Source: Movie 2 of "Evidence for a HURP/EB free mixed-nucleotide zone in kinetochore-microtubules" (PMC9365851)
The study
The authors follow the microtubule-associated protein HURP on kinetochore fibres (K-fibres), the microtubule bundles attached to kinetochores, in dividing human cells. During metaphase, sister kinetochore pairs oscillate along the spindle axis while their K-fibres alternate between growth and shrinkage.

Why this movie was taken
It is an additional example of the basic live imaging, with no drug treatment indicated. The cell is a metaphase hTERT-RPE1 cell (immortalised human retinal pigment epithelium). Green is endogenously tagged EGFP-HURP (gamma adjusted); magenta is HaloTag-CENP-A, marking kinetochores. Spinning disk microscopy, 5 z-planes 0.5 µm apart, one time point every 5 s; the printed clock reads 0 in the first frame and about 2 min 5 s in the last. The whole cell is in the left panel (scale bar 5 µm). The last frame also has a white box on the cell and an arrow to an enlarged strip at right (scale bar 1 µm); the right side is empty in the first frame. A small bar labelled 'Time' is a colour scale. The sequence may be replayed, so follow the clock.

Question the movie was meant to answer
How is HURP distributed along K-fibres relative to the kinetochores, and does this change as the kinetochores move?

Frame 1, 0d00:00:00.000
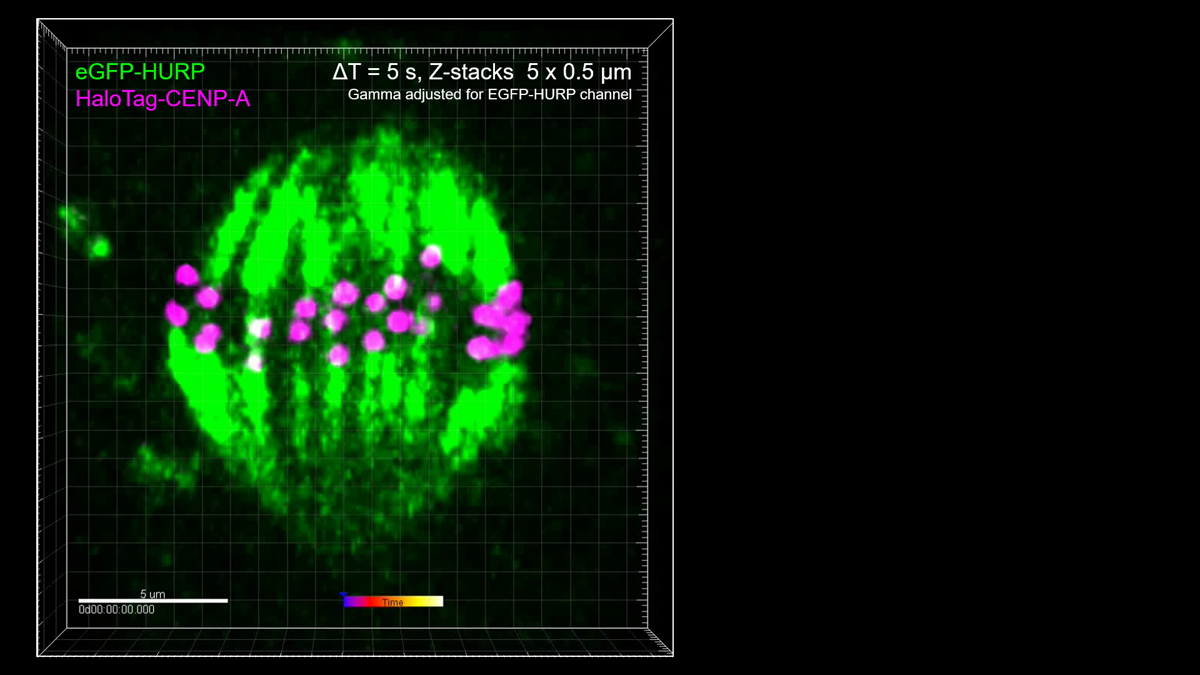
This human cell is in metaphase: its duplicated chromosomes are held at the spindle equator by K-fibres from opposite poles. CENP-A marks the centromeric chromatin beneath each kinetochore, and these spots form a loose band across the mid-spindle, some close enough along the spindle axis to be probable sister pairs. HURP binds and stabilises microtubules; other work shows that Ran-GTP made around chromosomes releases it from importin-β, favouring the chromosome-proximal part of K-fibres. Here HURP forms stripes in both half-spindles that fade toward the poles, so it occupies only part of each fibre.

In metaphase oscillation, the leading sister moves poleward as its K-fibre shortens at the kinetochore, while the trailing sister's fibre grows by adding tubulin there. The movie asks whether HURP's position follows that switch. Already the stripes differ: several in the upper half-spindle stop short of the nearest CENP-A spots, whereas some lower ones reach or nearly reach theirs. A gap could be newly added lattice that HURP has not yet occupied, but a single frame shows no direction of movement, and fibres leaving the thin imaged volume could look similar. The gamma adjustment makes stripe extent more trustworthy than brightness.

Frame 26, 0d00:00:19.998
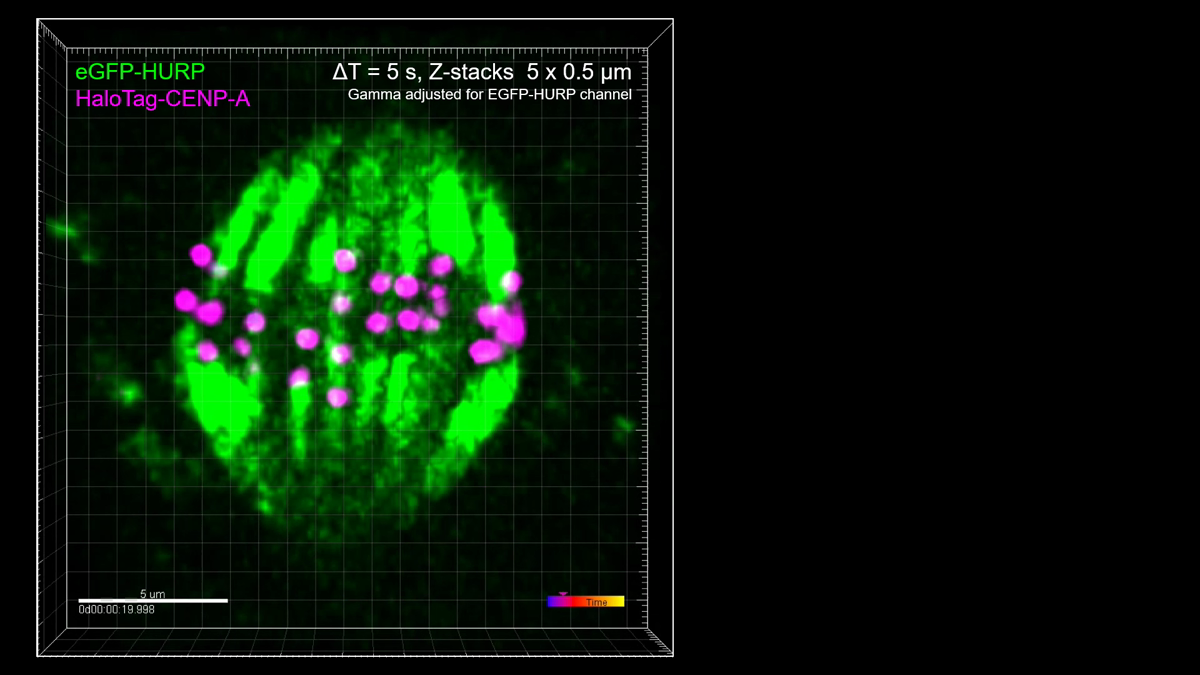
Sister pairs are now visibly oscillating, and HURP's contact with a kinetochore depends on its direction. Left of the spindle's centre, a probable pair travels toward the lower pole over successive time points, its leading sister by about 1.5 µm, and separates further, suggesting greater centromere stretch. The leading CENP-A spot closes on the HURP stripe ahead until they touch, as expected if its K-fibre loses tubulin at the kinetochore until depolymerisation reaches HURP-coated lattice.

Just right of centre, another probable pair shifts about 0.6 µm the opposite way. The stripe behind its trailing sister does not follow, leaving roughly 1 µm with little HURP. These opposite movements rule out whole-spindle drift and strengthen the earlier idea that gaps are newly grown lattice not yet occupied by HURP. Stripe ends move less than kinetochores, so HURP probably stays on older lattice, although turnover cannot be judged here. Dimming of central upper stripes may only mean fibres left the imaged volume.

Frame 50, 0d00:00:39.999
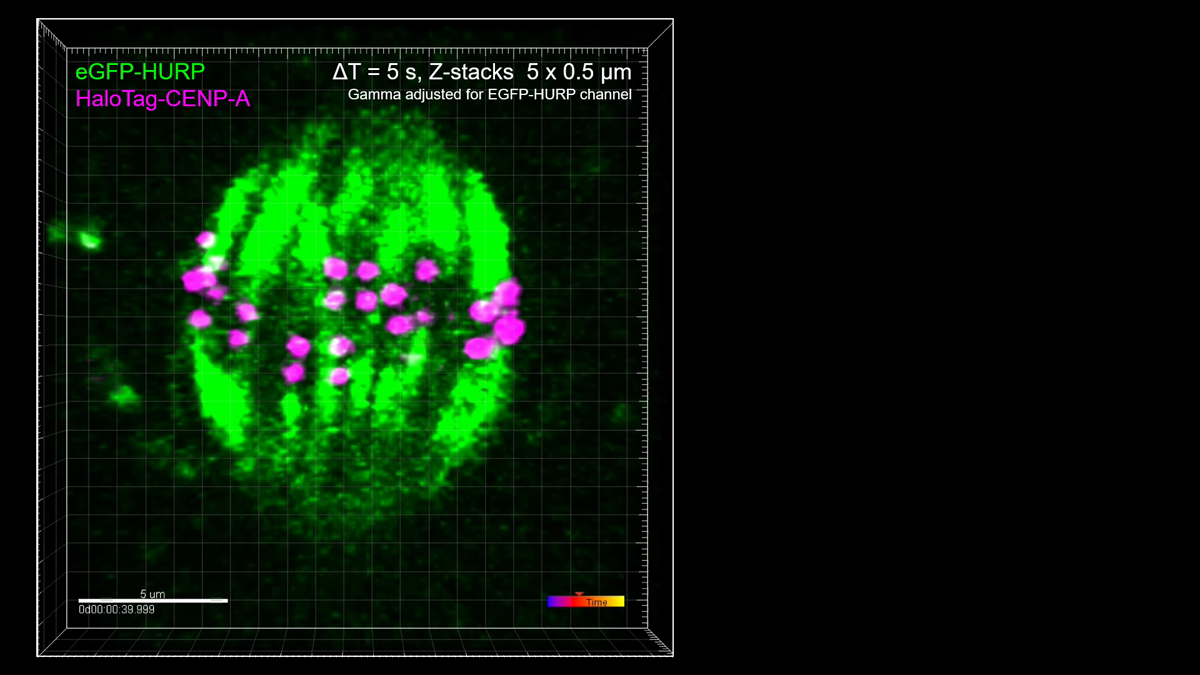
Two sister pairs have now switched direction, and HURP's relation to their kinetochores switches with them. In the pair left of centre that was heading for the lower pole, the leading sister slows, turns after 30 s and backs away by roughly 0.35 µm. The sisters draw from about 1.25 to 0.9 µm apart as centromere tension presumably relaxes. The HURP stripe it had been touching stays nearly in place, so a small gap opens, as expected if the K-fibre has switched from shrinking to growing at the kinetochore. The neighbouring pair also draws together before both sisters turn back.

The pair right of centre keeps moving toward the upper pole until about 30 s, and the HURP-poor stretch behind its trailing sister widens to roughly 1.6 µm. This supports HURP remaining on older lattice, with new lattice slow to acquire it. Its leading sister then turns first, moving back about 0.3 µm by 40 s while the trailing sister stalls. The first pair's stripe also looks shorter at its poleward end, either through HURP loss or because the fibre tilted out of the volume.

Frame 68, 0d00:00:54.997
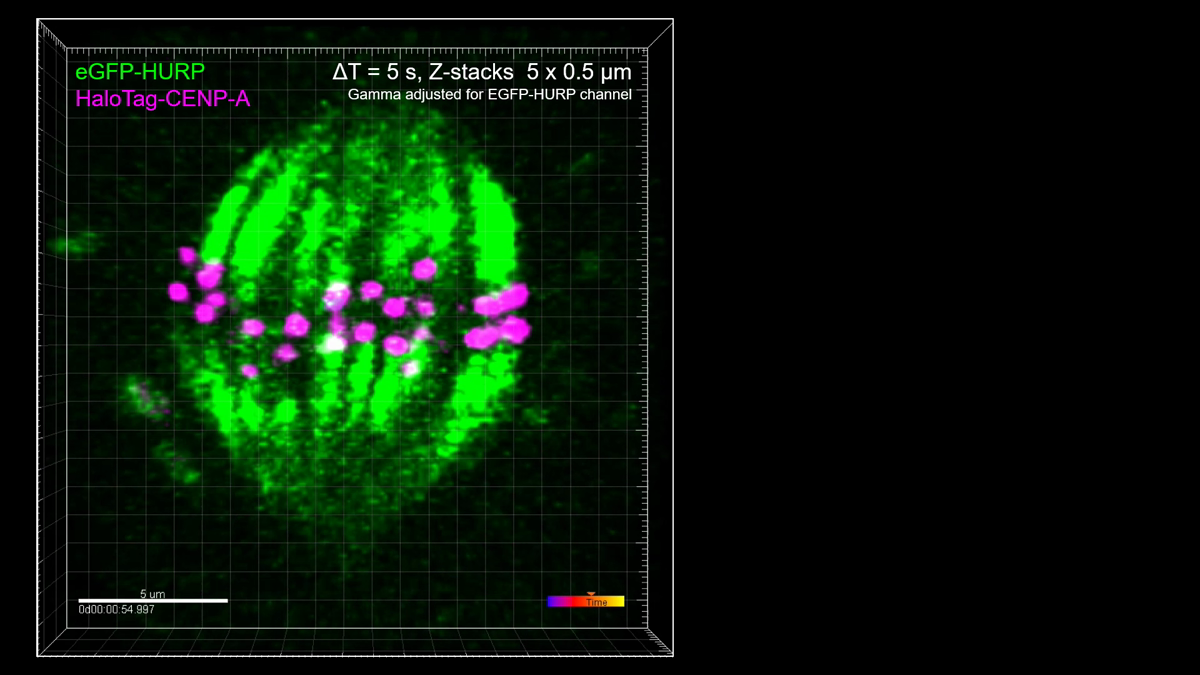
The pair right of centre is now in its return stroke, so the HURP-poor stretch that had widened behind a trailing kinetochore closes ahead of a leading one. Its lower sister moves about 1.1 µm in 15 s toward a HURP stripe whose end barely shifts. The gap shrinks from roughly 1.5 to under 0.5 µm and the sisters spread from about 1.0 to 1.5 µm, suggesting rising centromere tension. The K-fibre is probably shedding the lattice it recently added, bringing the kinetochore back to older, HURP-coated lattice.

The pair left of centre does the opposite, continuing about 0.7 µm toward the upper pole. Its lower HURP stripe stays behind, and the gap roughly doubles to 1.5 µm, as expected for continued growth at that kinetochore. Together, the pairs argue for a lasting HURP boundary that kinetochores approach and leave. Central spots from neighbouring pairs now crowd together, making sister identities and HURP overlap there uncertain.

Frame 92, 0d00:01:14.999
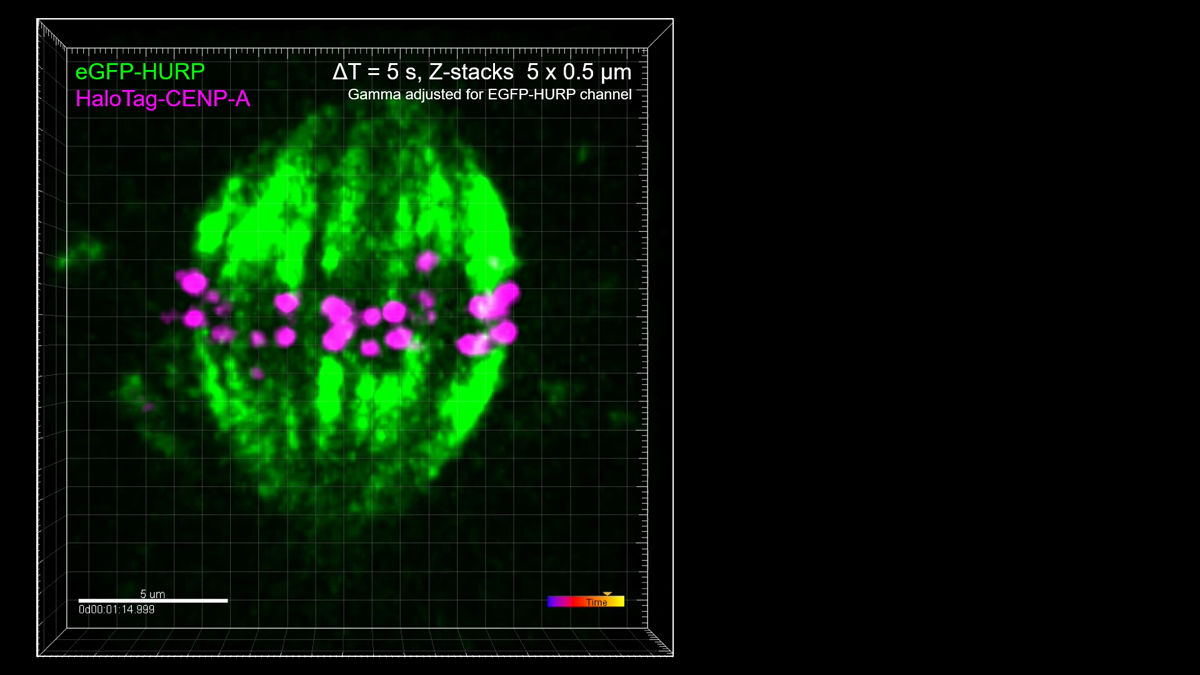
Leading sisters now reach HURP-coated lattice in both directions and then stall or turn back. The pair left of centre climbs about 0.9 µm by 70 s, its upper sister meeting the HURP stripe ahead at about 65 s as the sisters spread from 1.0 to 1.3 µm, then stops. Its trailing sister still faces a long HURP-poor stretch.

The pair right of centre closes its remaining gap and touches the lower stripe by about 60-65 s, but keeps going until 70 s while the stripe's end retreats with it by roughly 0.5 µm. By 75 s the leading sister has turned first, backing off about 0.2 µm. The sisters draw from about 1.5 to 1.1 µm apart, because the trailing sister had already been catching up, and a gap of roughly 0.5 µm reopens. Between these pairs, an upper kinetochore that touched a stripe tip at 65 s retreats about 0.9 µm in 10 s, leaving that tip nearly in place, although crowding makes its sister uncertain.

Switching near the HURP boundary raises the possibility that HURP-stabilised lattice resists further depolymerisation and favours rescue, but these few reversals show only coincidence.

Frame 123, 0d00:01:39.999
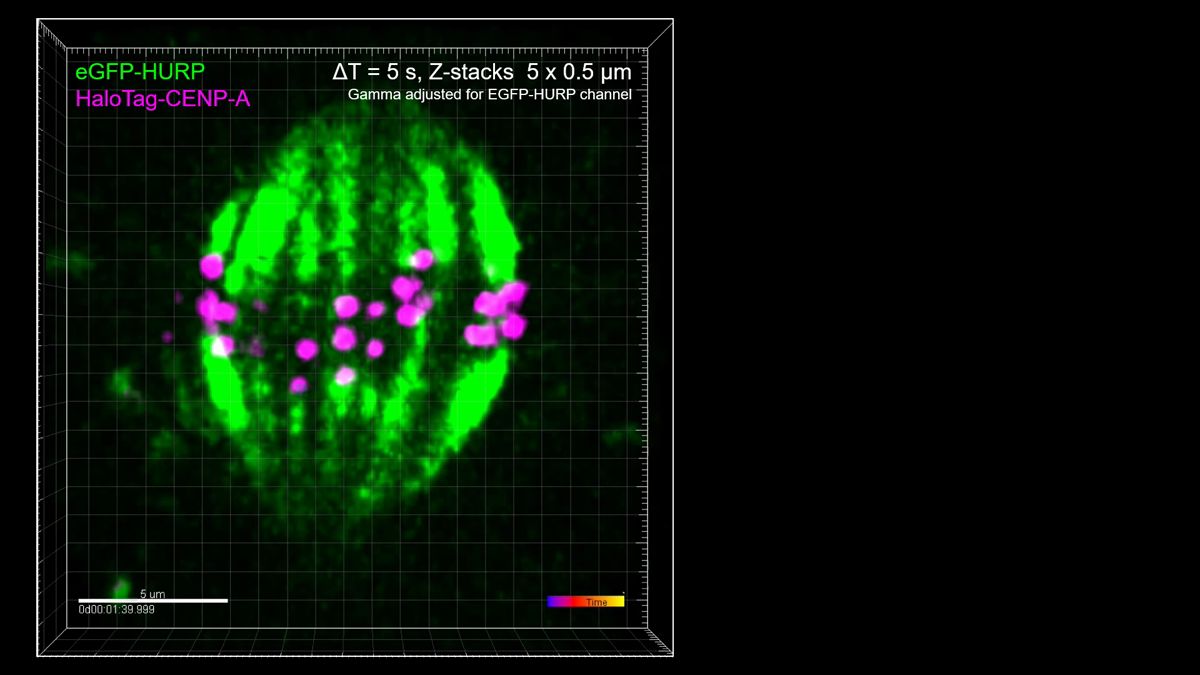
Leading kinetochores again slow or stop at HURP-coated lattice, and one appears to push into it. The pair left of centre has reversed and moves about 1.6 µm toward the lower pole, fastest at 80–90 s, then slows as its leading sister nears a thin HURP stripe. Its upper stripe stays behind, leaving a HURP-poor stretch of over 2 µm, as expected for renewed growth of the trailing K-fibre.

The pair right of centre that I followed earlier almost stops from 80 to 95 s, its sisters about 1.0-1.1 µm apart. The next pair to its right climbs about 1 µm from 75 s, stretches from 0.9 to 1.3 µm, meets an upper stripe near 90 s, then stalls and relaxes. A thin HURP strand below reaches almost to its trailing sister, perhaps on a neighbouring fibre.

From the central cluster, a kinetochore travels down and stops by 95 s, overlapping HURP beyond the stripe's earlier tip. That stripe shortens and dims, so HURP-coated lattice may slow depolymerisation without blocking it, although fibre tilt could also cause dimming.

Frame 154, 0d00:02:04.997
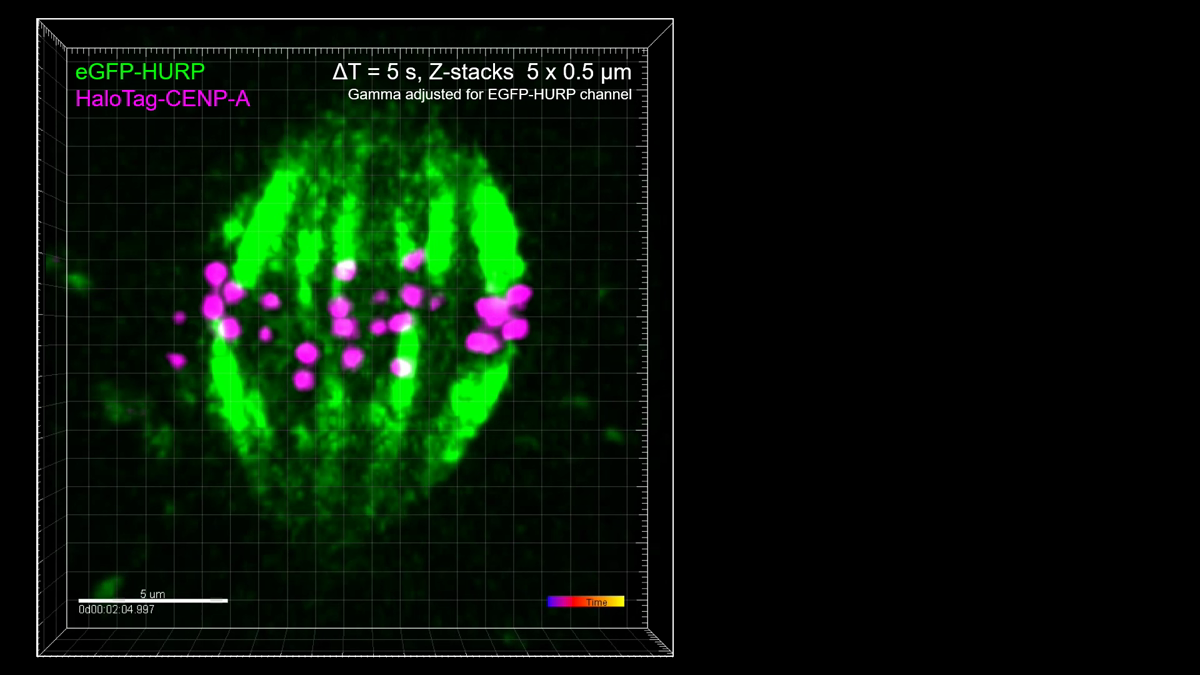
Kinetochores keep oscillating against HURP stripes that move much less, and contact with HURP again accompanies several turns. The pair left of centre stretches to about 1.5 µm as its leading sister nears the lower stripe at 110 s, then relaxes to 0.9 µm and backs away. At the spindle's left edge, an upper kinetochore touches HURP at 110 s and retreats about 0.5 µm, while that stripe shrinks to a patch, through HURP loss or fibre tilt. The central kinetochore that had penetrated HURP also withdraws, while another climbs about 1.2 µm into the upper stripe and slows.

Right of centre, a lower kinetochore, probably from a second pair, travels about 1.7 µm toward the lower pole, overlapping HURP most of the way and slowing only in the last 5 s. HURP also extends behind it on the chromosome side, which its own shrinking fibre cannot explain. A neighbouring K-fibre, or a bridging fibre like those that link sister K-fibres in other human cells (PMC4728446), probably overlaps it. This passage therefore does not show whether HURP on its own fibre would slow it. Contact may favour rescue, but that remains a correlation.

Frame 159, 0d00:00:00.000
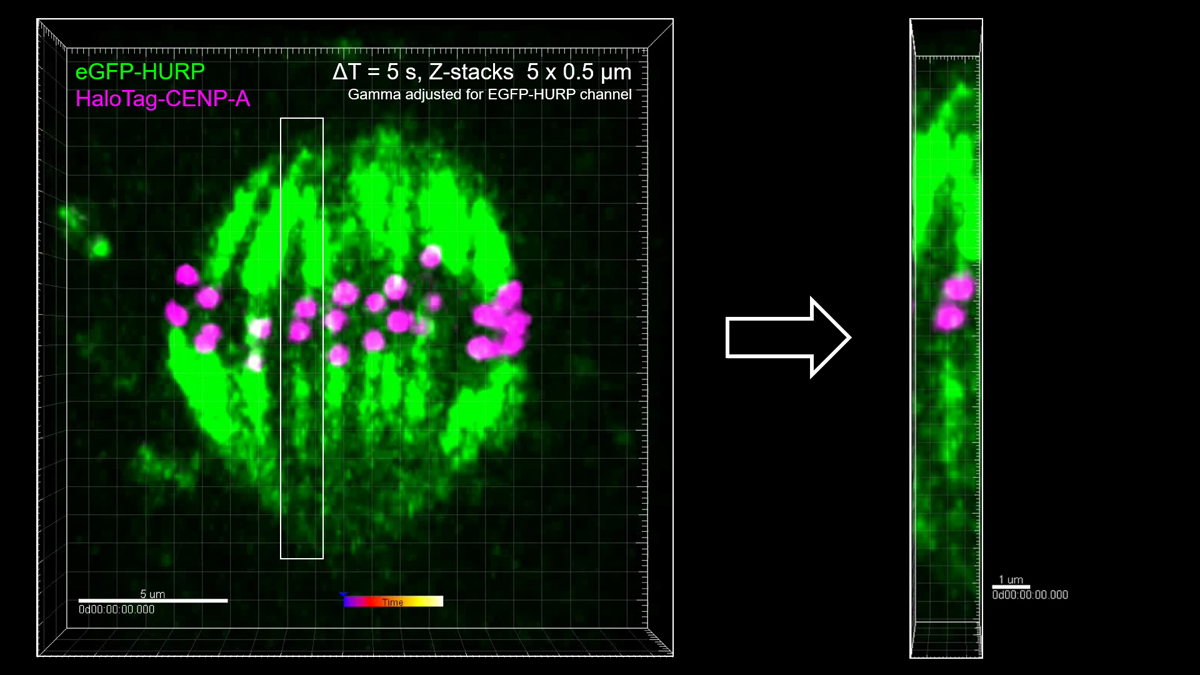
The clock has returned to zero, so the change from the previous frame is a replay, not a chromosome movement. The authors now isolate one sister pair, probably the left-of-centre pair followed earlier. Its sisters are only about 0.8 µm apart, suggesting a relaxed centromere, before the move toward the lower pole that stretched it.

HURP is unequal on the two sides. The strong upper stripe ends about 0.4 µm from the upper CENP-A spot, with a faint strand bridging the gap, while the lower fibre carries a thinner, patchy stripe that starts roughly 0.8 µm from its sister. A second upper stripe converging toward the pole probably belongs to a neighbouring K-fibre.

On the earlier reading, the lower gap is lattice added while that fibre grew, and the coming shrinkage removes it. The near-contact above would fit a kinetochore that has just reversed at HURP, but its earlier movement was not recorded.

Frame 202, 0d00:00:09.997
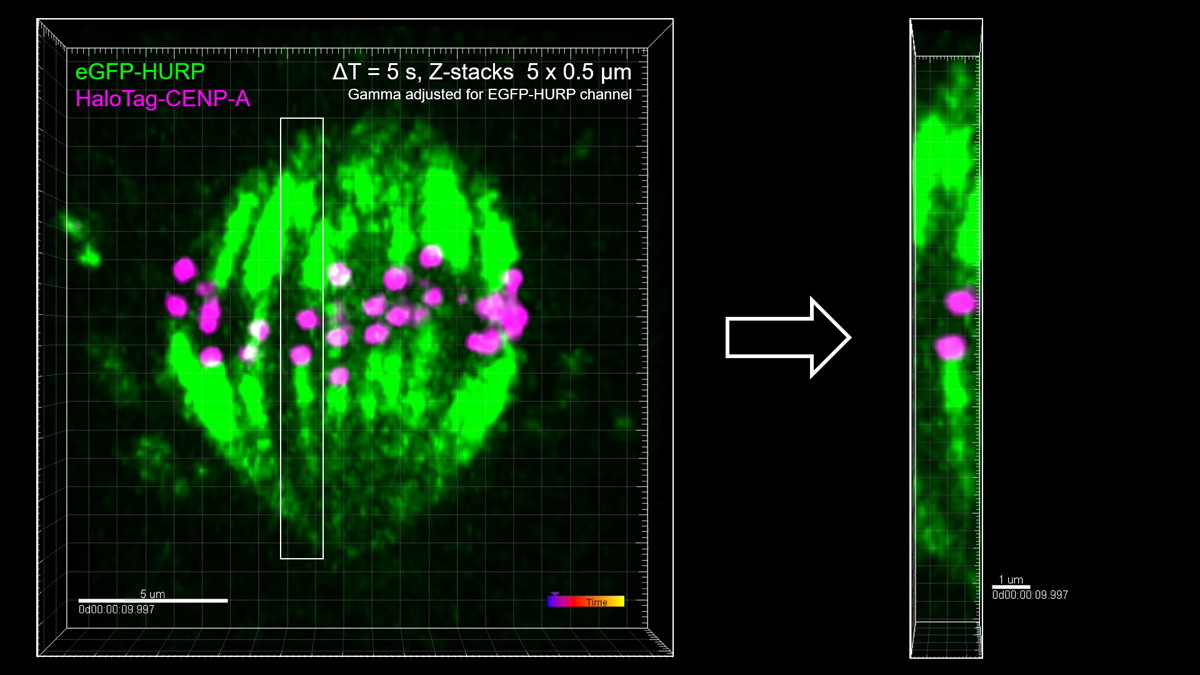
The isolated pair now moves toward the lower pole, and its HURP contacts change in opposite ways on the two sides. Over 10 s the leading sister travels about 0.8 µm while the trailing sister follows by only about 0.3 µm, so the pair widens from roughly 0.8 to 1.2 µm. The leading K-fibre probably shortens faster than the trailing one grows, stretching the centromere between them.

The lower HURP stripe's near end hardly moves, so the approaching kinetochore closes the gap and touches it. The upper stripe's end also stays nearly in place, and the gap behind the trailing sister grows to about 0.7 µm. The lower stripe looks brighter and more continuous near the kinetochore, perhaps because HURP has accumulated or its fibre has tilted into the imaged volume.

This replay shows the stationary boundary more clearly but is not an independent event. Its match in direction and stretch supports identifying this pair as the left-of-centre one.

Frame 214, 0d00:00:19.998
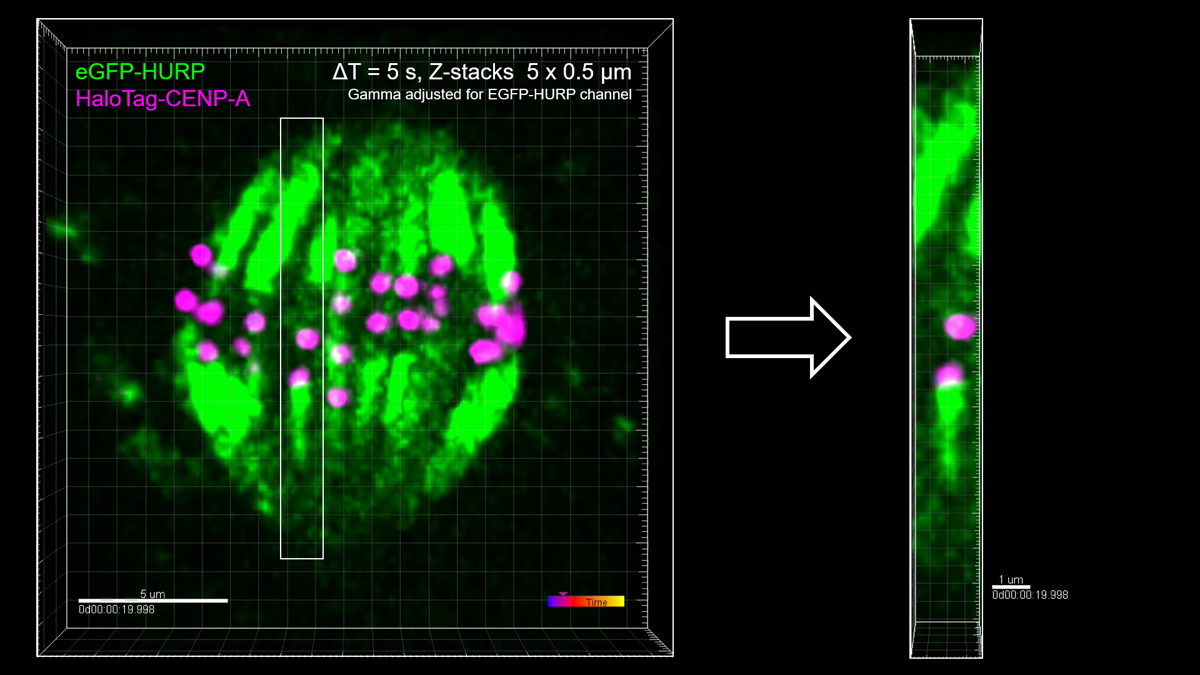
The leading K-fibre keeps shortening after its kinetochore has reached HURP, so contact does not stop depolymerisation. The leading sister moves about 0.7 µm farther toward the lower pole, overlapping the stripe's tip by 20 s. That tip, touched at about 10 s, has receded with the kinetochore by about the same distance. The stripe's end is therefore nearly fixed until reached, then probably retreats as HURP-coated lattice is removed. Poleward flux, about 1.2 µm/min on K-fibres of this cell line (PMC9364240), is too slow to explain a retreat of roughly 4 µm/min. HURP just poleward of this kinetochore is brighter than at the start although the spindle as a whole is not, which fits HURP accumulating on the shrinking fibre, unless the fibre tilted into the volume.

The trailing sister follows by nearly 0.6 µm while the HURP stripe behind it slips only about 0.3 µm poleward, perhaps carried by flux. That gap widens from about 0.7 to 1.5 µm, as expected if the fibre adds lattice that HURP does not quickly occupy. The sisters end about 1.35 µm apart, only slightly wider than before, so growth of the trailing fibre now nearly matches shrinkage ahead.

